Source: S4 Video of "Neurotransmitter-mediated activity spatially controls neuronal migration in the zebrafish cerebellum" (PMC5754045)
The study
The authors film tegmental hindbrain nuclei neurons (THNs) in living, sedated zebrafish embryos. THNs arise at the upper rhombic lip, move to the midbrain-hindbrain boundary (MHB) and then follow it ventrally. The authors use light-gated channels and drugs to test whether membrane polarization affects this migration.

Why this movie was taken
It compares THNs in four embryos recorded separately. By the printed labels, left to right: control (membrane-targeted YFP), hyperpolarization (SwiChR-YFP, an anion channel), depolarization (ChR2-YFP, a cation channel), and + Hexameth. (ChR2-YFP plus 500 µM hexamethonium, a nicotinic acetylcholine receptor blocker). The caption gives the second and third panels in the opposite order; the printed labels are followed here. Grey signal is YFP in atoh1a-driven THNs. Colored dots mark individual cells. Blue light (476 nm) was given every 10 min for control and SwiChR, every 1 min for ChR2. Embryos were mounted laterally, from about 28 hpf; anatomy is not labelled. Clock in h:min, 00:00 to 04:00, 25 frames, apparently 10 min apart. Scale bar 25 µm.

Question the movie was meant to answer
Does changing membrane polarization alter the movement of THNs along the MHB, and does the nicotinic blocker change the outcome of ChR2 stimulation?

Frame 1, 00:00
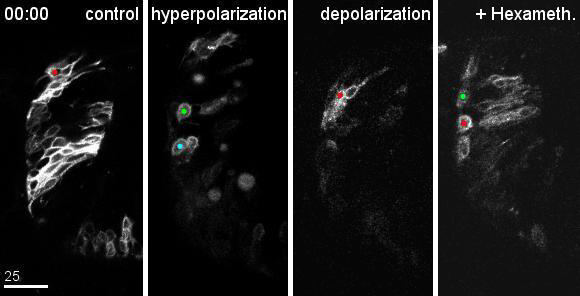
THNs are young atoh1a-lineage neurons that leave the upper rhombic lip, travel to the MHB, then turn and follow it ventrally. To move, such a neuron extends a leading process, grips its surroundings and pulls its soma forward, using a cytoskeleton that calcium can regulate. Membrane potential could feed into this through voltage-gated calcium entry. Light-opened ChR2 should depolarize the cells by admitting cations. SwiChR passes chloride, so its effect depends on the chloride gradient: it hyperpolarizes a cell with low internal chloride, but may only shunt, or even depolarize, one with high chloride. THNs begin weak expression of the chloride exporter KCC2 only after about 28 hpf and along the ventral MHB; earlier cells are proposed to load chloride through NKCC1 (PMC6132429). Hexamethonium tests whether any ChR2 effect requires nicotinic acetylcholine signalling.

At the start, membrane YFP outlines control neurons packed in streams of spindle-shaped cells, with thin processes probably reaching back toward the rhombic lip. The marked control cell lies at the upper end of one stream. The marked SwiChR cells are rounder and lie along the presumed MHB edge, as do the two marked hexamethonium cells, which sit in a column beside rows of elongated neurons. The marked ChR2 cell belongs to a small cluster that includes a long process. These cells start at different points on the route, and shape alone cannot yet be credited to the channels; displacement from here is the readout.

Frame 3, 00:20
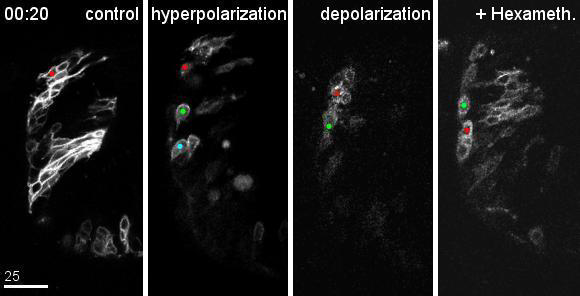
Over these first 20 minutes the neurons differ more in soma movement than in whether they are polarized. Under SwiChR, the two originally marked neurons have hardly moved their somata, yet the more dorsal one now tapers into a short ventral process and its neighbour also narrows ventrally. They can probably still orient and protrude; pulling the soma forward may be the step that lags. A third SwiChR cell is now marked dorsally.

A newly marked ChR2 neuron moves about 5 µm ventrally in 10 minutes, while the original one shows no net ventral advance. The long process in that cluster has disappeared, either retracted or out of the optical plane. Both hexamethonium-treated ChR2 neurons advance 4-5 µm in 20 minutes, so early movement persists despite nicotinic block.

The marked control neuron shifts only 1-2 µm, although fine processes on its MHB-facing side change form in each frame, apparently probing ahead of the cell. Protruding without soma advance is therefore not peculiar to SwiChR. With so few cells at different points on the route, no channel effect can yet be assigned.

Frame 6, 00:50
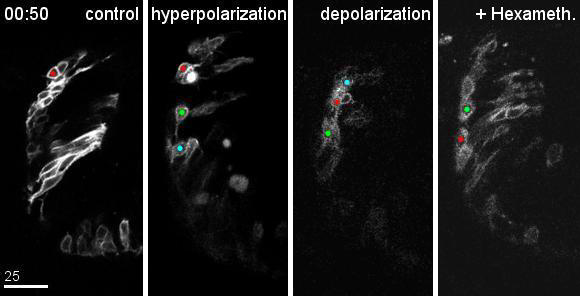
Under SwiChR, leading-process growth is separating from soma movement. The middle marked neuron lengthens its ventral process by about 5 µm, to reach its ventral neighbour, while all three marked somata shift only about 1 µm. Protrusion can therefore proceed while traction or soma pulling lags, perhaps because calcium entry is reduced, though calcium is not shown. A very bright rounded body appears beside the dorsal cell from 00:40; it may be a dying cell or one entering the optical plane.

ChR2 neurons move in steps. One advances about 3 µm and then nearly stalls, while the original marked cell, after no early progress, covers most of its 5 µm advance between 00:30 and 00:40. With hexamethonium, the two neurons advance about 2.5 and 5-6 µm, so nicotinic block has not stopped migration.

The marked control soma also remains in place. It has lost most of its MHB-facing processes by 00:50 and rounded up, so its first protrusions led to no step, while a fine ventral process appears near the end of the lower stream. Slow soma movement is therefore not specific to SwiChR; what differs is that the SwiChR process lasts.

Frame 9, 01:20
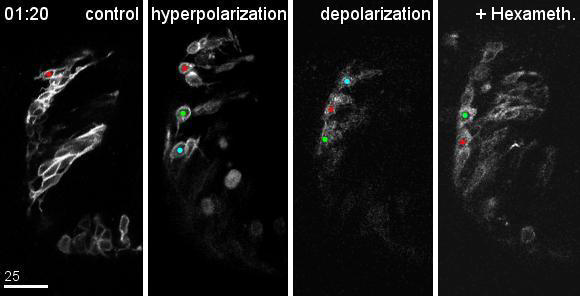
The control neuron now renews protrusion and, this time, its soma follows. The soma barely moves until 01:10, when fine processes reappear on its MHB-facing side. In the next 10 minutes the rounded cell elongates and shifts about 3 µm that way, probably as contacts grip and actomyosin drives the soma forward, although neither is labelled. Since its earlier processes came and went without a step, protrusion seems necessary but not sufficient. The middle SwiChR neuron still has its long ventral process, yet all three marked somata move only about 1 µm.

ChR2 neurons remain saltatory. The ventral one advances mainly after 01:00 and the middle one mostly after 01:10, for totals of about 4 and 5-6 µm; the dorsal one stays put. With hexamethonium, both neurons still advance, by about 3 and 2 µm, so any slowing is not yet clear.

The bright SwiChR body shrinks to a small cap between the marked neuron and an outlined neighbour that lies just ventral to it. The neighbour is a separate cell, so the fading does not say what the body is; passage through the optical plane is possible.

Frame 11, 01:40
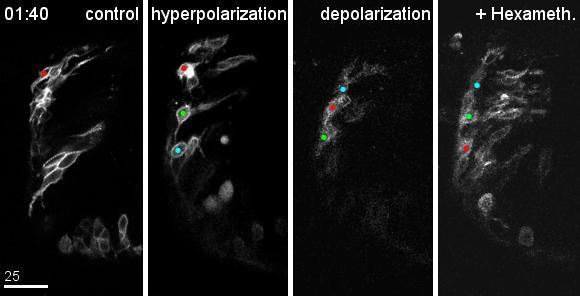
The marked control neuron is still moving its soma and appears to be starting its turn. Its soma advances about 3 µm toward the MHB across both 10-minute steps, and by 01:40 its outline stretches ventrally on the MHB-facing side. Redirecting the leading process before the soma follows would let contacts along the boundary steer it.

The SwiChR neurons remain almost parked: two somata do not move measurably and the ventral one shifts about 1 µm. The middle neuron keeps its long ventral process, so the polarity persists without soma advance, now in clearer contrast to control.

The dorsal ChR2 neuron, previously still, advances about 5 µm, mostly before 01:30, while the two ahead stall or drift back about 1 µm. The cells therefore alternate steps rather than travel as one block. With hexamethonium, the lower neuron advances about 4 µm ventrally, mainly before 01:30; the upper one shifts about 2 µm, mostly sideways. A third cell is now marked dorsally.

The bright SwiChR body is large again, against the trailing side of the dorsal marked neuron. The outlined neighbour remains visible beneath it, so these are separate cells, and the body's identity is still open.

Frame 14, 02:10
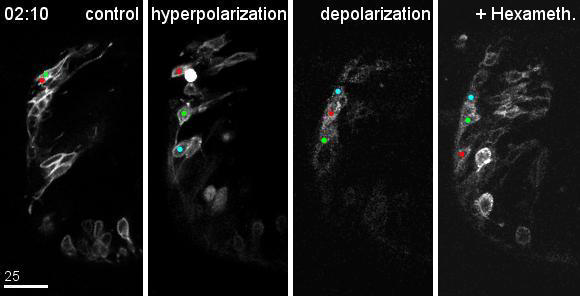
The control neuron takes its first clear ventral step. Its soma advances about 4 µm, mostly after 02:00, and this time downward along the boundary rather than only toward it, as the ventral process of the previous interval would predict. A second control neuron, marked from 01:50 just behind, also shifts nearly 4 µm ventrally, while lower control neurons stay put, so the tissue as a whole has not slid. One step does not yet show that the turn is complete.

Under SwiChR the block is partial. The dorsal neuron puts out a thin ventral process by 01:50, and its soma shifts about 3.5 µm, largely toward the MHB, before stalling after 02:00. This tempers my "almost parked" reading. The other two make no ventral progress, although the middle one keeps its long process. The bright body is now a smooth sphere pressed against the marked neuron's trailing side, possibly a rounded dying or dividing cell.

ChR2 neurons stay saltatory: the middle one gains nearly 4 µm, mainly after 02:00, while the ventral one gains only 1-2 µm. With hexamethonium, the dorsal neuron advances 7-8 µm, over half of it after 02:00, and the others about 2 and 4 µm. Nicotinic block still shows no clear slowing.

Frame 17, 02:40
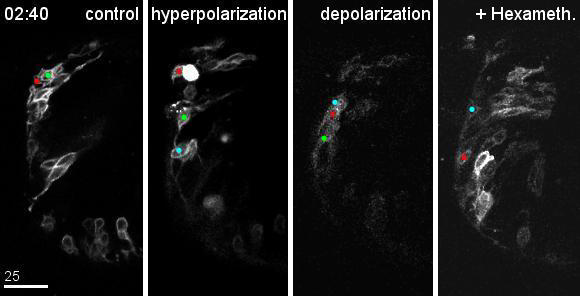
The neurons keep advancing in separate steps, so those behind can close on those ahead. The dorsal ChR2 neuron gains about 6 µm, mostly before 02:30, while the next does not advance and the ventral one drifts back about 1 µm. The trailing gap therefore halves, as expected if each cell cycles its own traction.

With hexamethonium, the dorsal neuron covers 6-7 µm on a similar schedule and the ventral one about 2 µm. The middle neuron gains about 2 µm, then its outline fades and can no longer be followed, probably by leaving the optical plane. Two bright unmarked neighbours elongate and taper ventrally, so nicotinic block leaves shape remodelling intact.

The leading control neuron shifts about 3 µm toward the MHB, mainly between 02:20 and 02:30, with almost no ventral gain; the one behind slips back about 3 µm by 02:20 and then regains about half of it. Control cells thus feel their way around the corner in steps of changing direction.

Under SwiChR, the middle soma creeps 2 µm along its long process; the others barely move. Bright specks accumulate beside it, perhaps cell fragments, so poor cell health could contribute to slow migration there.

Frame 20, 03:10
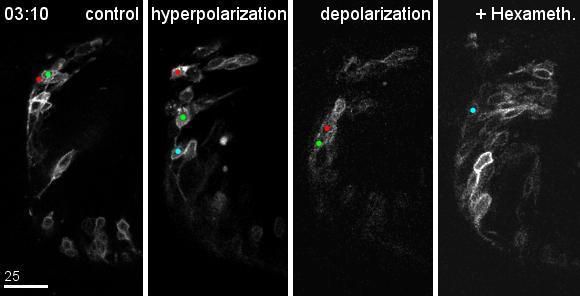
The ChR2 neurons are now the only marked cells making clear ventral progress. The middle one advances 8-9 µm, with about 4 µm before 02:50, a near-stall, and another 4 µm after 03:00. That rhythm fits repeated cycles of grip and soma pulling. It closes on the ventral neuron, which gains about 4 µm. The dorsal one creeps about 2 µm, then loses its marker.

With hexamethonium, the dorsal neuron stalls after its earlier fast run, and the ventral one is lost after 02:50. This is the first hint of slowing under the block, but from a single cell. A bright unmarked neighbour meanwhile grows a long ventral process without soma advance, so protrusion still works.

SwiChR somata shift 1 µm or less and the leading control slips back about 1.5 µm, so stalling here does not distinguish them. Below the ventral SwiChR neuron and its unmarked neighbour, thin ventral processes become clear and join into a strand about 20 µm long. The SwiChR sphere collapses: still intense at 02:50, it is a dim, angular body at 03:00 and a faint, emptied outline at 03:10. The marked neuron against it stays sharp, with a bright patch on its trailing side. Rupture of a dying cell is now the likelier reading, although no death marker is present.

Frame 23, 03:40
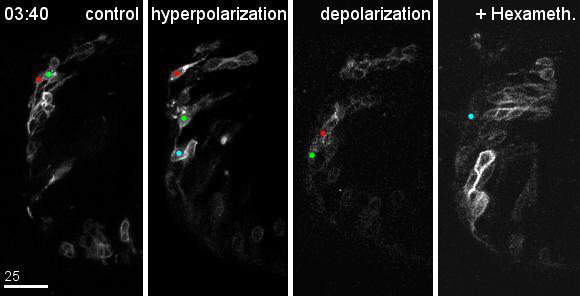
The ChR2 neurons keep stepping ventrally, and the leader now pulls ahead. The ventral one gains about 8 µm, mostly after 03:20. The middle one gains nearly 4 µm in two short steps separated by a pause, so the gap it had closed reopens, as expected if each cell times its own traction.

With hexamethonium, the dorsal neuron resumes, gaining about 4 µm ventrally. Its stall was therefore a pause, which weakens my hint of slowing under nicotinic block.

Under SwiChR, the marked somata shift only about 1 µm, yet the dorsal cell changes from angular to spindle-shaped by 03:30, with the bright patch drawn out into a trailing process toward the presumed rhombic lip, through the side the collapsed sphere had occupied. The specks near the middle neuron brighten again, so their fading was not lasting clearance.

Both marked control somata stay put, but a thin process, apparently from the leading one, runs about 13 µm ventrally along the boundary by 03:40, and unmarked neighbours stretch the same way. Protrusion outpacing soma movement is thus not confined to SwiChR. The leading control neuron has probably redirected its process ventrally ahead of its soma, and the marked cells alone may underestimate control migration.

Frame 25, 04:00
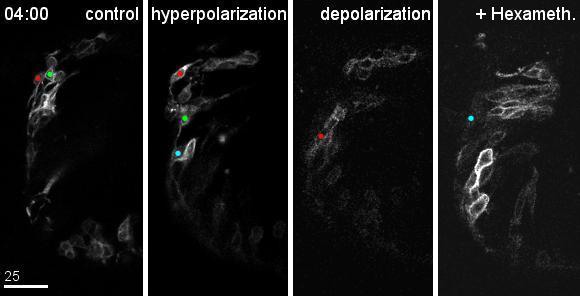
Most marked neurons end in a pause, while cells keep reshaping. The remaining ChR2 neuron gains only about 2 µm ventrally; the ventral one loses its marker after 03:40. With hexamethonium, the marked neuron advances about 1 µm. Ahead of a rounded unmarked group near the presumed rhombic lip, a process that was a faint thread at 03:40 brightens by 03:50 and reaches 4-5 µm closer to the MHB by 04:00. This is probably renewed leading-process growth, with part of the brightening due to the optical plane, and fits polarization persisting under nicotinic block.

Under SwiChR, no soma advances: the dorsal one slips about 1.5 µm back, although its thin ventral process becomes clearer. Both marked control somata also end where they were, while thin ventral processes persist beneath the leading one, and farther ventrally an unmarked process shows a branched end, possibly an exploring growth cone.

Across the movie, SwiChR neurons protrude with little soma travel, but the control neurons end in the same state. ChR2 neurons step farther and hexamethonium does not abolish that stepping. Late control stalls, different starting positions and few cells leave channel-specific effects suggestive, not established.

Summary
THNs are young neurons that migrate by extending a leading process, gripping their surroundings and pulling the soma after it. Membrane potential could tune this cycle, probably through calcium entry, which is not labelled here.

The leading marked control neuron made and lost short processes without moving, then advanced toward the MHB from 01:10 until about 02:30 and stalled, apparently with a thin ventral process by 03:40. Its net displacement was about 10 µm in 4 h; the follower's was about 3 µm in its last 2 h 10 min.

SwiChR neurons remained polarized: the middle one had a long ventral process by 00:50 and kept it to 04:00. Their somata nevertheless shifted only about 4-6 µm, or 1-1.6 µm/h. A bright sphere beside the dorsal one collapsed between 02:50 and 03:10, probably a dying cell.

ChR2 neurons advanced ventrally in uneven steps, each on its own schedule. The one followed throughout covered about 26 µm, roughly 6 µm/h.

With hexamethonium, stepping continued. One neuron moved about 18 µm by 02:10, and the dorsal one about 12 µm from 02:10 to 04:00, despite a pause near 03:10. Unmarked neighbours also extended long processes.

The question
Partly. By the printed labels, ChR2 neurons travel farther than the marked control cells, and SwiChR neurons less than the leading control but about as slowly as its follower; compare 00:00, 02:10 and 04:00. These controls may be slow examples: in the study's hexamethonium movie (S7), a marked control cell moved about 21 µm in 4 h, near the ChR2 value here. A ChR2 speed-up is therefore not secured by this movie.

Hexamethonium does not visibly reduce ChR2-associated movement (00:00 to 02:10, then 02:10 to 04:00), so that movement probably does not need nicotinic signalling. In S7, a cell under hexamethonium alone moved about 16 µm in 4 h, slower than the treated ChR2 cells here. That fits ChR2 bypassing the block, but rests on single cells from separate embryos.

There is one embryo per condition, few marked cells, different starting positions and more frequent light for ChR2. The caption also reverses two panels, although the similar dim signal in the last two supports the printed order. Neither voltage nor calcium is shown, and SwiChR need not hyperpolarize dorsal THNs, because the chloride exporter KCC2 is reported only weakly, ventrally and after 28 hpf (PMC6132429).

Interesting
1. Under SwiChR, leading processes form and persist without soma advance (00:50 to 04:00). Soma pulling may be more voltage-sensitive than protrusion; in cerebellar granule cells, calcium rises accompany soma translocation and chelating calcium inhibits it (PMC7490296). Confidence is low to moderate, because the leading control cell does the same late (03:40 to 04:00) and the collapsed sphere and specks could mean poor cell health. Image calcium, myosin and a death marker together, then switch SwiChR off and look for recovery.

2. ChR2 neurons step out of phase: gaps close by 03:10 and reopen by 03:40, despite shared light pulses. Depolarization may permit or strengthen steps whose timing each cell sets itself. I am fairly sure of the asynchrony, unsure of the cause. Track many cells in 3D with a calcium reporter while varying pulse interval.

3. The lower control stream thins from many neurons at 00:00 to one clear soma at 03:10, while the marked dorsal cells stall. Migration may depend on position along the route, so marked cells could underestimate control speed. Confidence is low, since cells may leave the optical plane. Photoconvert neurons in both streams and follow them in full volumes.

